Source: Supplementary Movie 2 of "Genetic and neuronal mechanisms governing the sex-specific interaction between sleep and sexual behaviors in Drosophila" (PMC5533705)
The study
The authors manipulate and record neurons linked to courtship (P1 neurons, male-specific) and to sleep (DN1 circadian clock neurons) in Drosophila, and ask how the two behaviors interact at the genetic and neuronal levels.

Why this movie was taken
It is part of a test for functional connection between the two groups. It shows a brain explant from a male of genotype R18H11-LexA/LexAop2-GCamp6m; R15A01-GAL4/UAS-P2X2. DN1 neurons carry the calcium sensor GCaMP6m (grayscale, brighter when calcium rises). P1 neurons carry P2X2, an ATP-gated depolarizing channel, and are not labelled. ATP (10 mM) is puffed from an electrode placed near P1 neurons (25 ms pressure pulse, 20 psi). Single panel, upright microscope, 40x water immersion objective, 470 nm LED, CCD camera, acquired at 3 Hz according to the methods. The moment of the puff is not given for this movie, and there is no printed clock or scale bar. A separate movie shows the control without P2X2.

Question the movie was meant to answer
Does GCaMP6m fluorescence in DN1 neurons change when ATP is applied to P2X2-expressing P1 neurons, and if so where and when?

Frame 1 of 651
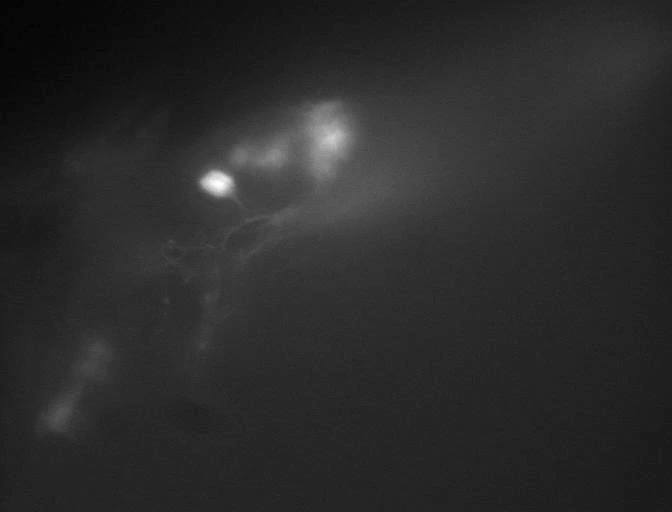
The DN1 neurons are dorsal clock cells whose molecular clock and firing help time sleep and waking, while the male-specific P1 neurons integrate mate cues and drive courtship. The experiment asks whether P1 activity reaches DN1. Flies lack native P2X receptors, so puffed ATP should open P2X2 and depolarize P1 selectively; if P1 excites DN1, directly or through intermediates, calcium entering DN1 should bind GCaMP6m and raise its fluorescence. Inhibition could lower it, though only if resting calcium is high enough to show a fall.

One DN1 cell body lies in focus, giving off a single primary neurite, as insect neurons typically do, toward a fine, branched arbor with a few bead-like swellings, possibly synaptic varicosities. Blurred bright patches beside it are probably other DN1 somata at another depth, overlapping so that individual cells cannot be separated. Fainter processes run away from the cluster, and the dim, distant patch is unidentified. P1 cells are present but unlabelled.

The neurons are probably at rest, but one frame cannot establish this: the puff time is unknown, and the bright soma may reflect sensor abundance and focus as much as calcium. The neurites are dim, so this frame provides the reference for any later rise.

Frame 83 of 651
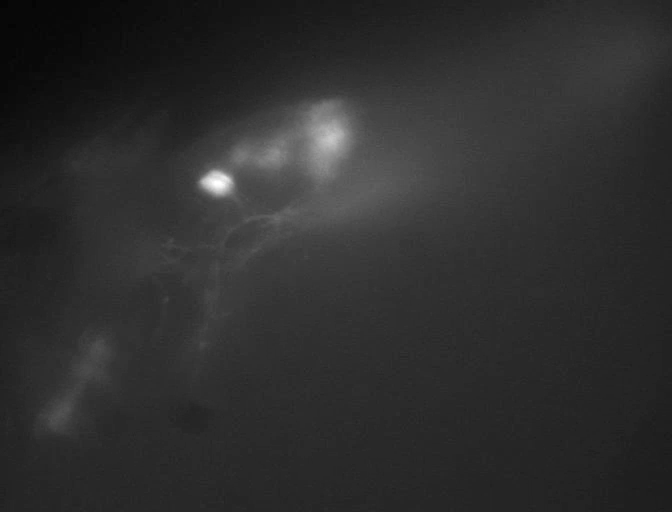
DN1 calcium shows no prompt change after ATP, which the movie itself marks with a "+ATP" label that appears at about frame 31 and stays to about frame 49. Frame 1 is therefore a true pre-puff baseline. By frame 83, about 17 s after the label appears if movie frames match the 3 Hz acquisition, the focused soma is within about a tenth of its starting GCaMP6m signal and its blurred neighbours within about 7%, all drifting slightly down without a step. These levels are read against the unlabelled tissue, because each frame is displayed relative to its own brightest cell, which keeps the focused soma at the top of the range whatever its calcium does.

P2X2 opens within milliseconds of binding ATP, so strong, fast excitation from P1 should probably have raised GCaMP6m within seconds, and none appears. The gentle decline is small enough to be bleaching. ATP may be reaching P1 slowly, or P1 influence may pass through intermediate neurons or neuromodulators; weak coupling or slow inhibition also remains possible.

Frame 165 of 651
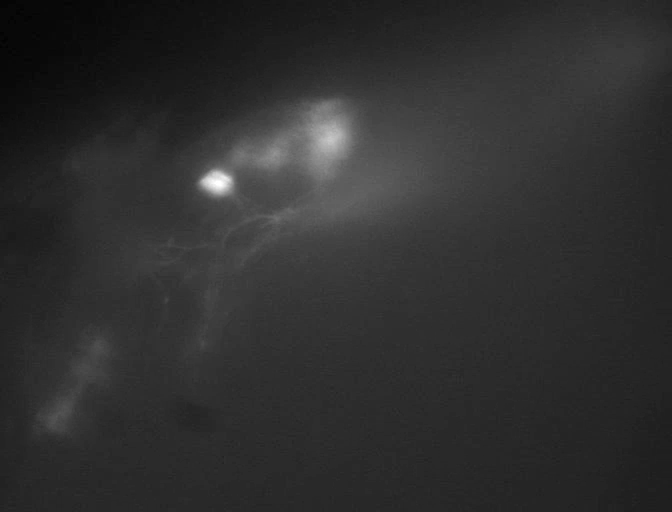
DN1 neurons still show no sustained calcium response about 45 s after the ATP label appears, if movie frames keep the 3 Hz rate. Measured against unlabelled tissue, GCaMP6m falls only about 4% in the focused soma over this interval and about 2% in its blurred neighbours, and the arbor softens slightly. So slow a loss is hard to separate from bleaching or focal drift, so it is not good evidence of inhibition.

This makes a strong, fast excitatory link from P1 less likely, because such a link should have raised DN1 calcium soon after P2X2 opened. A 25 ms puff is also diluted by diffusion, so direct P1 drive has probably weakened by now unless recurrent activity sustains it. A slow peptide or amine signal, or a polysynaptic route, could still act later. DN1 cells often fire spontaneously in other recordings (PMC8959858), so a loss of drive could show here as a fall in calcium as readily as excitation would show as a rise.

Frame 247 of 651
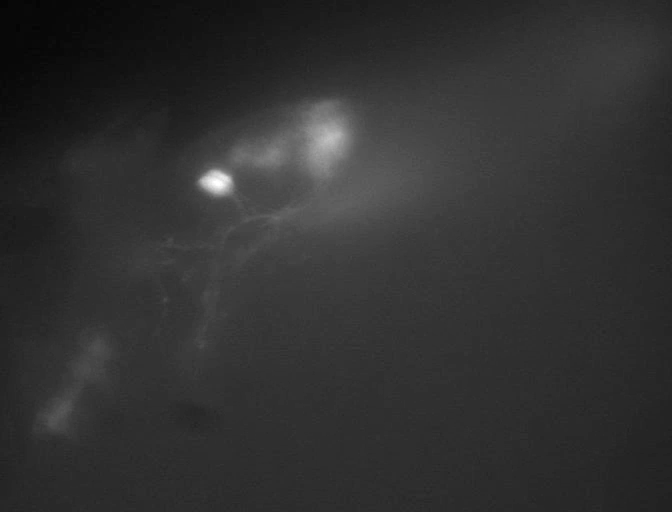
DN1 neurons begin to lose calcium signal together near the end of this interval, after about a minute of near-stability. GCaMP6m stays almost level until about frame 225, then starts down at roughly frame 230 to 240, about 66 to 70 s after the ATP label appears if movie frames keep the 3 Hz rate. By frame 247, at 72 s, the middle patch and the large neighbouring soma group have each lost about a tenth or more of their earlier signal, the haze over the neurite tract has also dropped, and the focused soma has begun to follow.

The fall is visible only relative to unlabelled tissue, because the display is rescaled to its brightest cell in every frame. Somata at different depths turn down almost at once, which suits a shared influence on the group better than bleaching. Slow inhibition or loss of tonic drive, perhaps relayed from P1, would lower calcium this way if the cells were active at rest. A slight tissue shift begins too, so some focal contribution is possible.

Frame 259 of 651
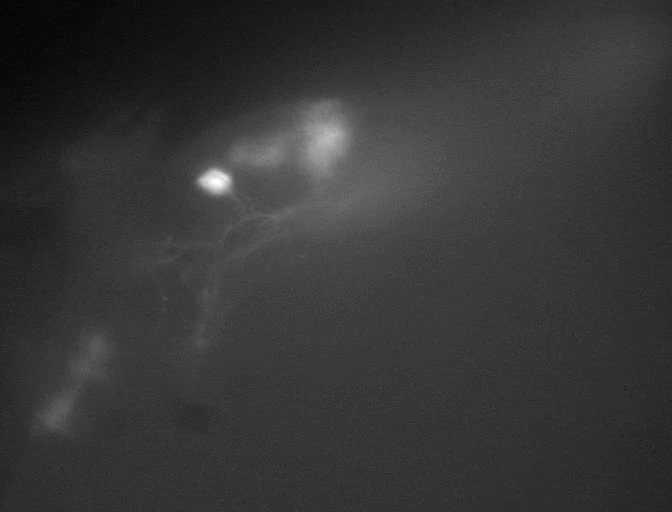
DN1 neurons are now losing calcium signal quickly, about 76 s after the ATP label appears if movie frames keep the 3 Hz rate. Over these 4 s, background-subtracted GCaMP6m in the focused soma falls from about 79% to 68% of its pre-ATP level, and the large soma group and middle patch fall by a similar step. The glow that seems to lift around the cells is mostly the reverse side of this: each frame is scaled to its brightest soma, so as that soma dims, the unlabelled tissue is displayed brighter.

The soma moves slightly but keeps its width, whereas simple defocus should spread its light over a wider patch. A fall in calcium across several DN1 cells is therefore the better reading. Hyperpolarization, through an inhibitory transmitter or a modulator acting on potassium channels, would close voltage-gated calcium channels and let pumps lower calcium over seconds. If P1 is the source, its effect on DN1 at this stage is inhibitory and slow.

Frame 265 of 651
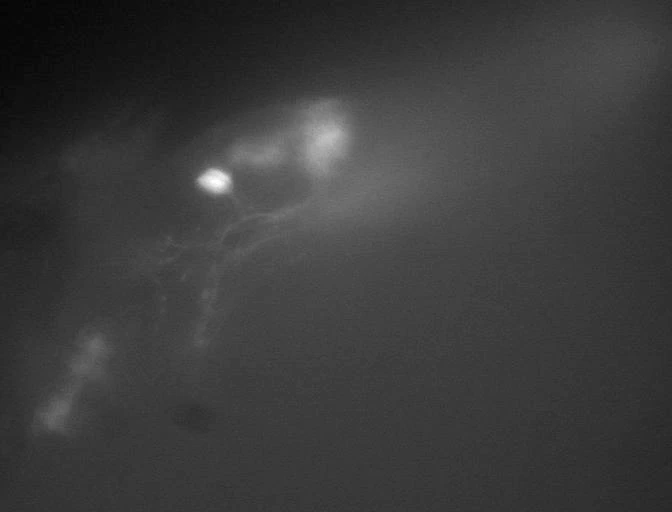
The shared calcium fall in DN1 neurons continues over these 2 s, about 78 s after the ATP label appears if movie frames keep the 3 Hz rate. Background-subtracted GCaMP6m in the focused soma drops from about 68% to 62% of its pre-ATP level although the cell still looks brightest, because the display follows it down. The middle patch and the large soma group dim by about another 4% of baseline, and the fine side branches lose contrast at the same time.

Loss in somata and neurites together fits a drop in calcium throughout these cells, as expected if firing slows or stops and voltage-gated entry shuts off along the whole membrane. Some neurites can look clearer while they dim because the surrounding tissue is displayed brighter, so apparent gains in the neurite bundle are not evidence of calcium entry. A slow inhibitory influence from P1 is possible, but acidification inside the cells could also dim GCaMP6m, and P1 activity itself is not recorded.

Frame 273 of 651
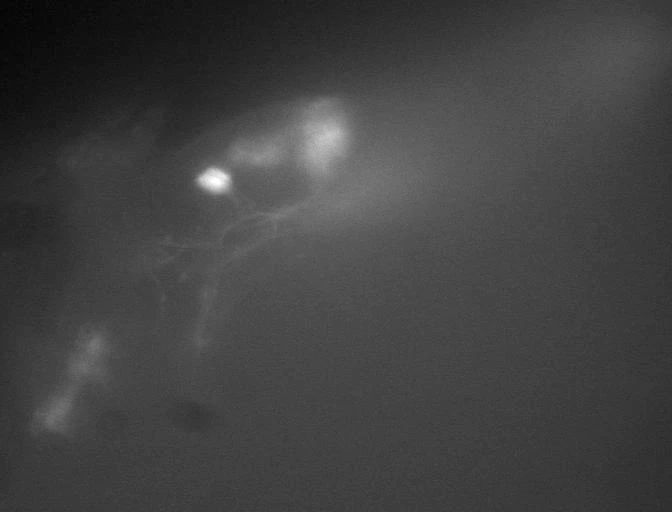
DN1 calcium signal keeps falling over these 3 s, about 81 s after the ATP label appears if movie frames keep the 3 Hz rate. Background-subtracted GCaMP6m in the focused soma passes from about 62% to 53% of its pre-ATP level, and the middle patch and large soma group also lose a little more. The tract's branch point and side branches lose contrast in step, so the decline is not confined to the cell bodies.

GCaMP6m releases calcium in about a second or so, much faster than this decline, so the sensor is probably following a slow change in calcium itself. That pace suits gradually building inhibition or fading tonic drive rather than a single brief inhibitory synaptic event. The brighter surrounding glow again reflects display scaling to a dimming cell, not labelled neurites filling with calcium. The soma keeps its outline and width while it dims, which still argues against defocus as the main cause.

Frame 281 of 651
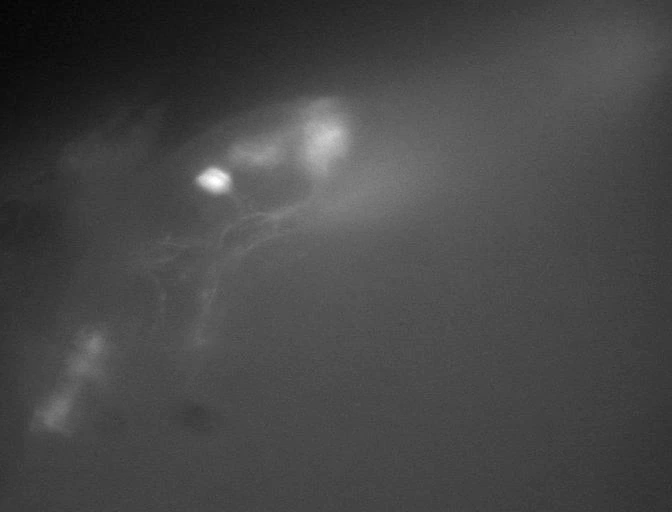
The focused DN1 neuron has now lost about half of its pre-ATP calcium signal, about 83 s after the ATP label appears if movie frames keep the 3 Hz rate. Its background-subtracted GCaMP6m falls from about 53% to 47% of baseline over these 3 s. The neighbouring somata fall more gently, to roughly 60 to 65% including the diffuse light over them, so their decline may be starting to slow.

A fall this deep means that GCaMP6m was well above its calcium-free brightness before ATP, so this neuron probably had high resting calcium and may have been firing tonically. Such cells can report inhibition, which a silent cell could not. The diffuse glow beside the soma does not show slow excitation: dark and unlabelled tissue appears brighter by a similar factor, because the frame is scaled to the dimming soma. Beads on the descending branch come and go with small movement, while side branches lose contrast overall.

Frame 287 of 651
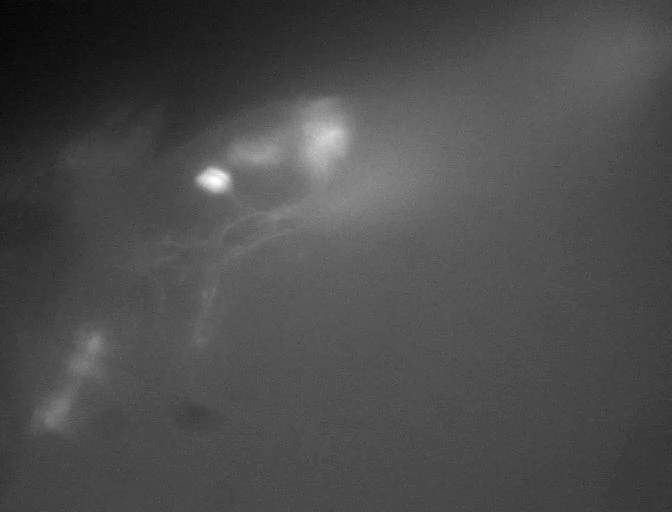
DN1 calcium signal still declines, but more slowly, about 85 s after the ATP label appears if movie frames keep the 3 Hz rate. Over these 2 s background-subtracted GCaMP6m in the focused soma falls from about 47% to 43% of its pre-ATP level, while the middle patch and the large soma group lose only 1 to 3% of baseline. The side branches and thin descending process keep fading, as expected if calcium is low throughout the cell.

A slowing fall is what calcium extrusion gives as the cell approaches a new, lower steady level: once voltage-gated entry has largely stopped, pumps and exchangers remove progressively less. The haze beneath the neighbouring somata seems to spread only because the display is scaled to the dimming soma; measured against unlabelled tissue it is about a fifth below its starting level. Any influence of P1 at this time is therefore more consistent with inhibition of DN1 than with slow excitation.

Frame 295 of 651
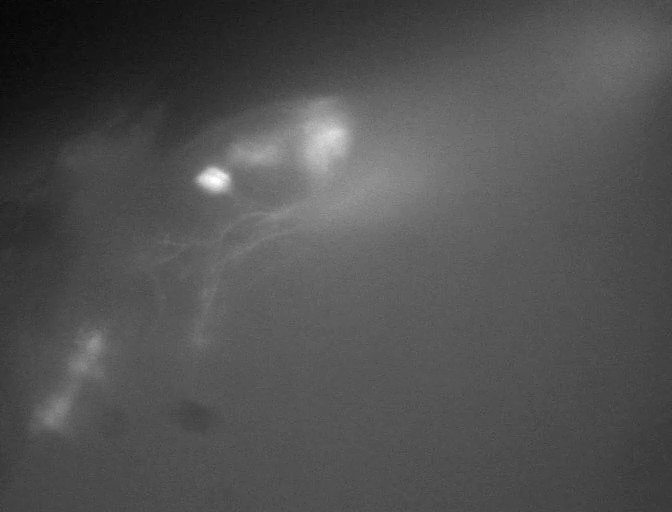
The neighbouring DN1 neurons approach the bottom of their calcium fall about 88 s after the ATP label appears, if movie frames keep the 3 Hz rate. Their signal changes by only 1 to 2% of baseline over these 3 s and sits near 55 to 62% of its pre-ATP level, with diffuse light over them included. The focused soma is still losing calcium signal, from about 43% to 39%, so the cells share the decline but not its exact time course.

Different depths of inhibition, or different resting firing and extrusion rates, could make one cell fall further and longer than its neighbours; different amounts of overlying glow could exaggerate the contrast. The side branches do not regain signal: their fork can still be traced, but its contrast has dropped again, so input confined to that fork is not supported. The haze along the tract is level near its own minimum.

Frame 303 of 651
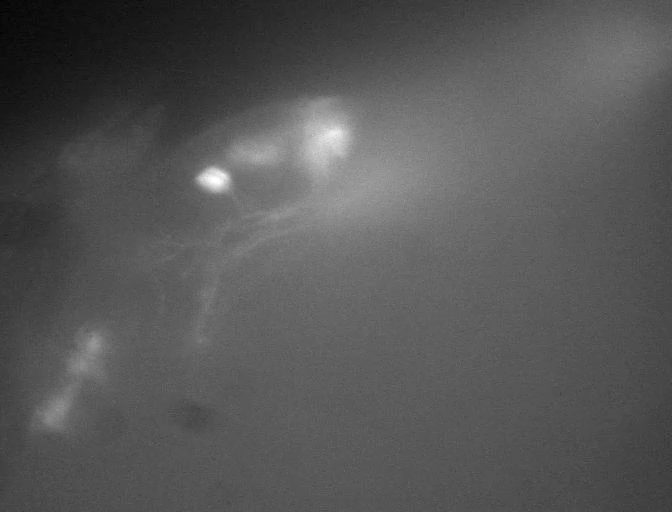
The large neighbouring DN1 group reaches the floor of its calcium fall about 91 s after the ATP label appears, if movie frames keep the 3 Hz rate. GCaMP6m in the group's core is steady over these 3 s at about 55% of its pre-ATP level, and the middle patch and haze are nearly level too. The focused soma still declines, from about 39% to 35%. The group's core looks fuller on screen because that soma no longer greatly outshines it and the display brightens everything else in compensation.

A floor this long after the puff means that calcium entry and extrusion have come close to balance at a low level, probably with the cells firing little. The floor could reflect sustained inhibition or removal of an excitatory input, and the movie cannot distinguish them. Neurites remain faint, as a quiet cell's would. There is no sign here of a calcium rise in DN1.

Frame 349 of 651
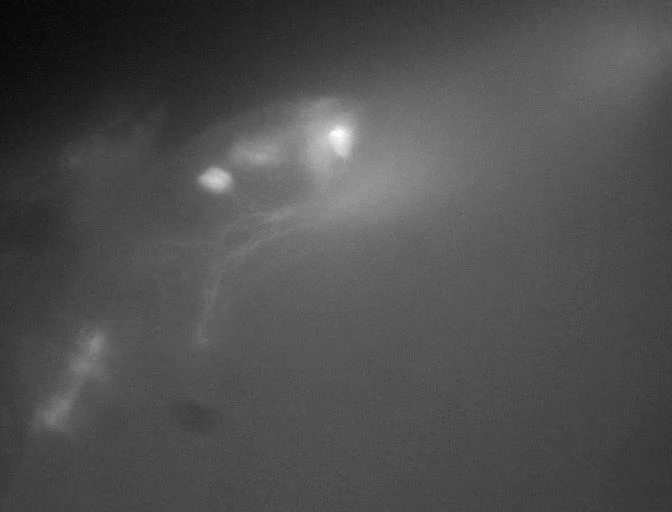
One DN1 soma in the neighbouring group starts to regain calcium signal while the originally focused soma is still low, about 106 s after the ATP label appears if movie frames keep the 3 Hz rate. Measured against unlabelled tissue, this teardrop-shaped cell climbs from about 55% to 63% of its pre-ATP level over these 15 s. The tissue around it in the group recovers less and later. The focused soma falls further, from about 35% to 27%, although its decline is levelling off.

The cells are therefore not leaving the trough together: the teardrop cell may be released from inhibition earlier, or be more excitable. It tapers toward the tract, probably where its primary neurite leaves. Its edge also sharpens, so a small focus shift helps it stand out, and it now becomes the brightest object in the frame. The middle patch and the haze over the tract rise slightly as well, which makes the first sign of recovery a shared one, but all remain below baseline.

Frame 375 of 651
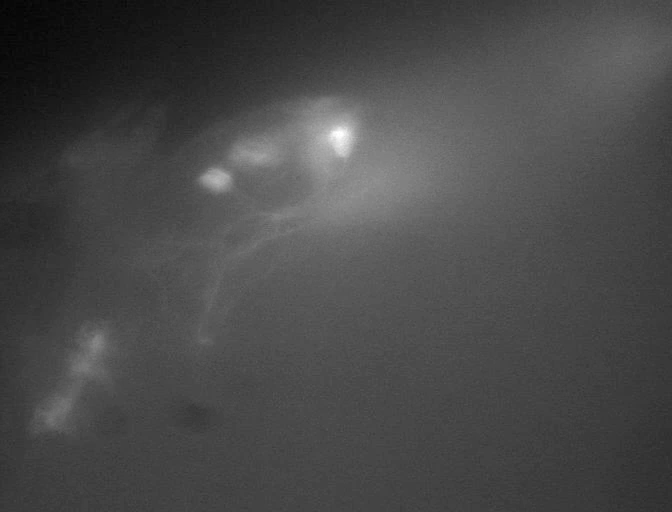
The teardrop-shaped DN1 neuron and the middle patch keep recovering while the originally focused neuron sits at its lowest calcium, about 115 s after the ATP label appears if movie frames keep the 3 Hz rate. Over these 9 s the teardrop soma rises from about 63% to 69% of its pre-ATP level and the middle patch from about 63% to 68%. The teardrop cell looks level on screen only because it now sets the top of the display. The haze along the tract recovers to nearly 90%, while the focused soma falls from about 27% to 25%.

Recovery in one cell with a trough in another argues against a single change in light or focus and suggests differences in how long DN1 cells stay inhibited. The focused soma is dim but not broader than before ATP, so defocus alone does not explain its loss. Nor does bleaching, which should not reverse in the neighbouring cells. The quiet cells are regaining calcium gradually, probably as inhibition or modulation wanes.

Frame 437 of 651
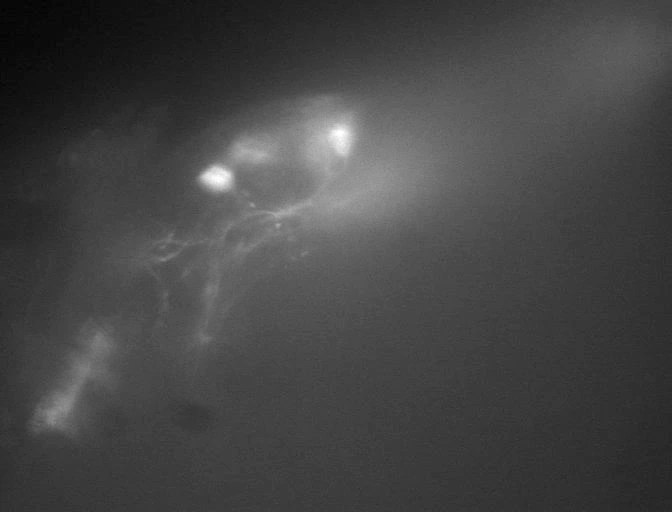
DN1 neurons begin a coordinated calcium rise in this interval, about 135 s after the ATP label appears if movie frames keep the 3 Hz rate. Recovery is gradual until about frame 410, then accelerates: background-subtracted GCaMP6m in the originally focused soma roughly doubles, from about 25% to 54% of its pre-ATP level, while its neurite, the tract and fine arbor brighten and varicosities emerge. The middle patch, teardrop soma and haze over the tract rise as well, and a process can now be followed from the teardrop cell toward the tract.

The tract's branch point and the side branches already exceed their pre-ATP contrast while every soma is still below its own baseline. Thin neurites have little volume and can fill quickly, so synaptic or voltage-gated entry would show there first. The cells could be rebounding as inhibition lifts, or receiving delayed excitation through intermediate neurons. A focus shift also sharpens some branches, since the detail differs from frame 1, but it should not raise separate somata and diffuse neurite light together.

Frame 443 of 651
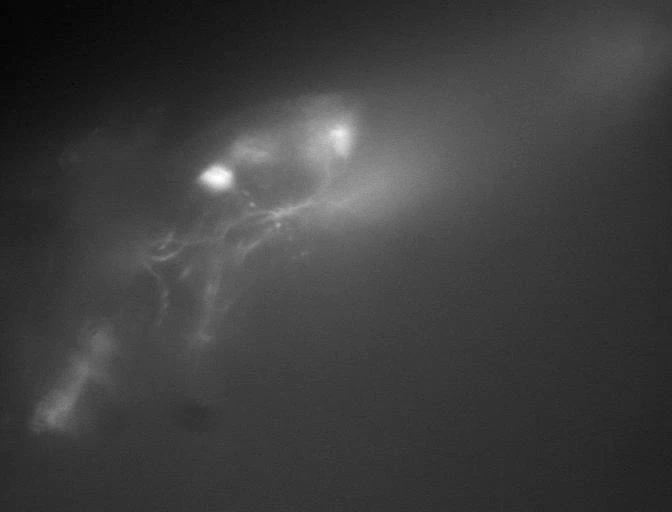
The coordinated DN1 calcium rise continues over these 2 s, about 137 s after the ATP label appears if movie frames keep the 3 Hz rate. Background-subtracted GCaMP6m in the originally focused soma climbs from about 54% to 64% of its pre-ATP level. It looks level near the top of the display only because it has again become the brightest cell and now sets that top. The middle patch and both parts of the large group gain about 5 to 7% of baseline, and the haze over the tract gains about 12%.

The neurites lead: contrast at the tract's branch point is now about one and a half times its pre-ATP value, and the side branches are higher still, with the thin descending process standing out as a continuous line. Connected branches and separate somata rising together fit excitation reaching much of the DN1 group, either by rebound from inhibition or by delayed input. Small movement of the tissue may exaggerate individual branches. P1 as the source remains an inference.

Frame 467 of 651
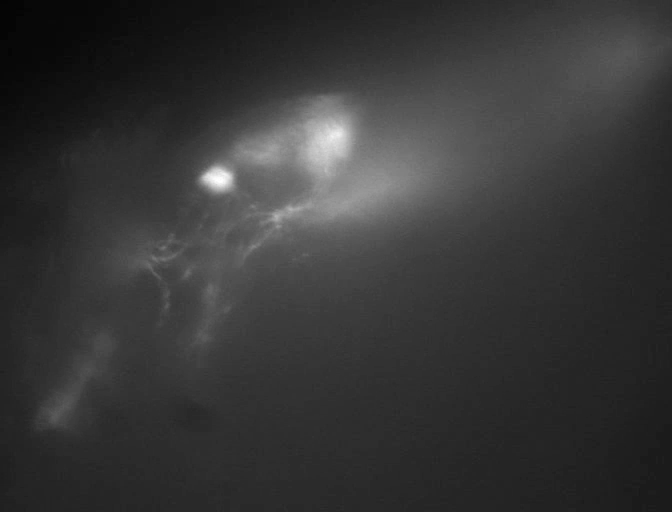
DN1 calcium rises past its pre-ATP level in most labelled parts, about 145 s after the ATP label appears if movie frames keep the 3 Hz rate. The haze around the tract climbs to about 1.6 times baseline by frame 461 and then levels off, and contrast at the branch point reaches about 2.2 times. The large soma group and middle patch follow, going from about 90% to roughly 120 to 130% as the group fills in around the teardrop-shaped cell. The originally focused soma recovers from about 64% to 85%.

This order fits calcium entering neurites first and then somata, through synaptic drive or voltage-gated channels. Several DN1 cells take part, so a network-wide excitation or rebound from the earlier low-calcium state is likelier than independent spontaneous firing. The long delay would suit slow modulators or recurrent intermediate neurons more than a direct fast synapse from P1. The distant patch loses detail and dims, so a focus shift adds to the change.

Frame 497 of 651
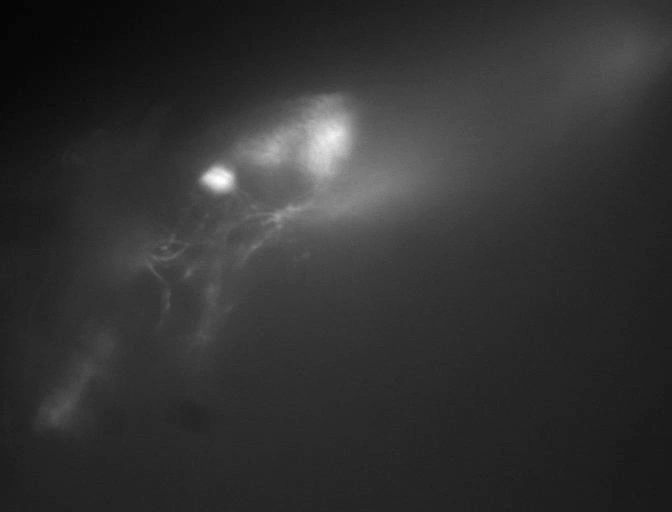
The neighbouring DN1 neurons reach the peak of their calcium rise, about 155 s after the ATP label appears if movie frames keep the 3 Hz rate. GCaMP6m in the large soma group and the middle patch climbs for roughly the first 5 s and then levels off at about 125 to 145% of the pre-ATP level. The originally focused soma keeps recovering, from about 85% to 94%, a gain hidden on screen because this cell sets the top of the display.

The haze along the tract and the contrast at its branch point start to fall meanwhile, so spill-over from the haze cannot explain the brighter somata. If that haze comes from DN1 neurites, their calcium is falling first; thin neurites generally clear calcium faster than cell bodies, because they have more membrane for their volume.

The branch point stays in place, which makes a large focal shift less likely. The DN1 cells have thus passed from a deep trough to an overshoot, as in rebound or delayed excitation. Spontaneous network activity remains possible.

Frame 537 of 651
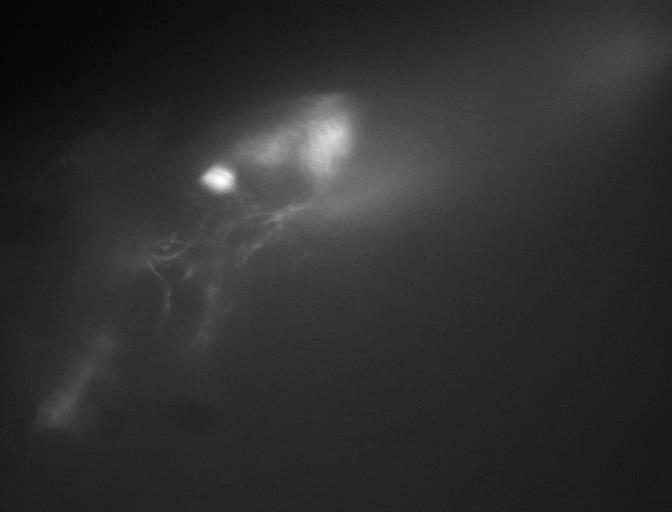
The neighbouring DN1 neurons are now slowly coming down from their calcium peak, about 169 s after the ATP label appears if movie frames keep the 3 Hz rate. Over these 13 s GCaMP6m in the large soma group and middle patch falls by about 7% of baseline but stays well above its pre-ATP level. The haze along the tract and the contrast at its branch point fall faster. GCaMP6m releases calcium within about a second or so, so a decline this slow would reflect calcium itself: probably drive that is waning while pumps and exchangers clear what has entered, rather than drive that has stopped abruptly.

The originally focused soma is still completing its recovery, from about 94% to 99%, so bleaching cannot account for the decline elsewhere. Cells that recovered at different times are also passing their peaks at different times, which suggests differences in input or excitability within DN1. The group keeps its outline, so a large focal shift is unlikely.

